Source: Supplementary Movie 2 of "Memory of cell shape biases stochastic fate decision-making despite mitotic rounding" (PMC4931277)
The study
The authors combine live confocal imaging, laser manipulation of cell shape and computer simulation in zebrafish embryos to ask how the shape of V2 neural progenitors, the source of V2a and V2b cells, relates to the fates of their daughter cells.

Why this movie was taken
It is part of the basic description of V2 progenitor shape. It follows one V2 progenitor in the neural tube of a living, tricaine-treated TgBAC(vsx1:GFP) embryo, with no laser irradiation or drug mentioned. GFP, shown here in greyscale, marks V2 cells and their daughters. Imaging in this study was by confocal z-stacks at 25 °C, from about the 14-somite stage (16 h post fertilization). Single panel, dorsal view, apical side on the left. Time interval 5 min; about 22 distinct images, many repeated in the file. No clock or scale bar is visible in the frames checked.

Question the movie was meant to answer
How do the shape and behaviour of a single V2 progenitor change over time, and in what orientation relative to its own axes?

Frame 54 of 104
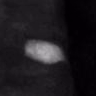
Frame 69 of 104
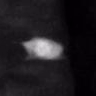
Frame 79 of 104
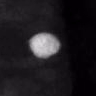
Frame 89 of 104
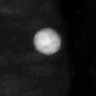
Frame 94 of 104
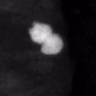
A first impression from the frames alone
A recurring basal corner predicts the division tilt and the basal daughter's new corner. Seen: the cell draws out a basal point or thread at the same corner in 54, 59/62, 69 and 76. The corner is lost during rounding (79-89). The sisters then separate on a diagonal whose basal end points roughly toward it (94), and by 99 the basal daughter has a blunt corner facing the same way. By eye, a line from the cell centre to the basal thread in 76 lies closer to the division axis than the cell's long axis does, which may account for part of the roughly 30 degree mismatch in the summary. Known: in cultured cells, retraction fibres left at interphase adhesions can orient the spindle of a round cell and guide respreading. Inference: a basal adhesion kept through mitosis could act as positional memory here, so adhesion geometry may matter more than overall elongation. One cell in one plane could match by chance, and the sloping tissue edge itself favours an acute corner on that side.

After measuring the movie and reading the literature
Basal corner is not shown to steer division
In one zebrafish spinal-cord progenitor a short-lived corner and faint tail at the outer edge point roughly the way the cell later divides, but a second cell divides at a larger tilt with no such corner, so the corner is not shown to steer division.

The tests that could decide this claim cannot be run here: many V2 progenitors in 3D, a membrane marker through rounding, and removal of the basal point. The one repeat available went against it (0 of 1 cell).

V2 progenitors in the zebrafish spinal cord round up and divide once. The first reader proposed that a basal corner kept before rounding predicts the division tilt and the basal daughter's own corner. Apical is on the left by the caption, so the corner is at the lower right.

In this one cell the corner is clear in frame 59, weak in 69, and nearly absent in 54, 64 and 74. A faint tail runs down the basal edge in 69-74 and its signal is gone from 79. The last long axis is about -15 deg and the division axis about -45. The body corner, at -18 to -31, falls between them. The tail tip in 74, at -37 to -40, is within 5-8 deg of the division axis. That favours the reader and is a closer match than I first read by eye. But a random point on the basal arc would beat the long axis about half the time, and apical points of similar or larger size point elsewhere, so one cell is no test.

The daughter's corner is absent in frame 94 and present in 99. Corrected for 15 px of tissue drift, it lies about 8-12 px from the old corner sites on a cell about 29 px wide: the same quadrant, not the same place.

In Supplementary Movie 5 the spike is apical and the basal end smooth, yet the division turns from about -10 to -14 to -52 to -60. A corner is therefore not required for a tilt. That cell does carry a DeltaC patch at -60 to -30 deg during early rounding, faded later, so a mark without a corner is not excluded. Division angles in the paper scatter widely (n=314), so a 30 deg tilt is ordinary.

The source reports no retraction fibres in rounding V2 cells; its single image shows two membrane spurs, so this is not final. Basal protrusions in these progenitors are published, and in 4 of 7 cells remained at mitosis. Fibre-guided spindles are known in HeLa cells, and alignment without physical memory has been modelled.

Seen: an intermittent corner, a brief tail, a tilted division, one counterexample. Untested: any causal link. The simplest reading is a known protrusion being withdrawn and a loosely oriented division that share a quadrant.

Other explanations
Adhesion or fibre memory (about 7%). For: tail tip direction; fibres guide spindles in cultured cells. Against: no tail signal from 79, though cytoplasmic GFP can miss a thin fibre; authors report no fibres in V2 cells; Movie 5; new corner not at the old place. Open: Supplementary Fig. 13 shows two membrane spurs on one rounded cell, fibres or neighbour membrane. A dark GFP band there, if a metaphase plate, would put the spindle far from the line through the spurs (by eye, one cell).
Tissue edge makes the acute corner (about 10%; can coexist with the best reading). For: edge at -79 to -82 deg; early frames 1-19 have a lower-right corner too. Against: does not explain the tail.
Drift, focus or projection (remaining few %). Drift is real and was corrected; one view limits every angle.

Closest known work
Nearest, opened: PMC6584357 (passages). Same cell type and behaviour: basal protrusions before and sometimes through mitosis. The passages read do not relate them to division angle. What is left as new is only that untested relation.
PMC4910015 (opened, passages): edge retraction and fibres set the spindle axis in HeLa cells; same idea, different system.
PMC7521479 (opened, passages): spindle finds the old long axis without a fixed cue; a rival.
PMC5356445 (opened, passages): vsx1 non-apical progenitors lose apical contact before mitosis; background.
PMC7614879 and PMC6381790 (not opened; abstract openings): retraction fibres as shape memory in cultured cells; junction positions predict division in Xenopus tissue.

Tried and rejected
Corner angle and excess at three thresholds; the measure finds the obvious apical spike in 49 (about +5 px). Persisting fibre in 79-89: none, with the same measure finding the tail in 69-74. Tail-tip search by edge-aligned background: tip at -37 to -40 in 74, closer to the division axis than my eye reading; kept as evidence against me. Random-arc null: 50-51%. Old and new corner at one tissue position: not closely. Movie 5 shape and division and DeltaC by sector. Movie 1 too coarse; Movie 6 no division.

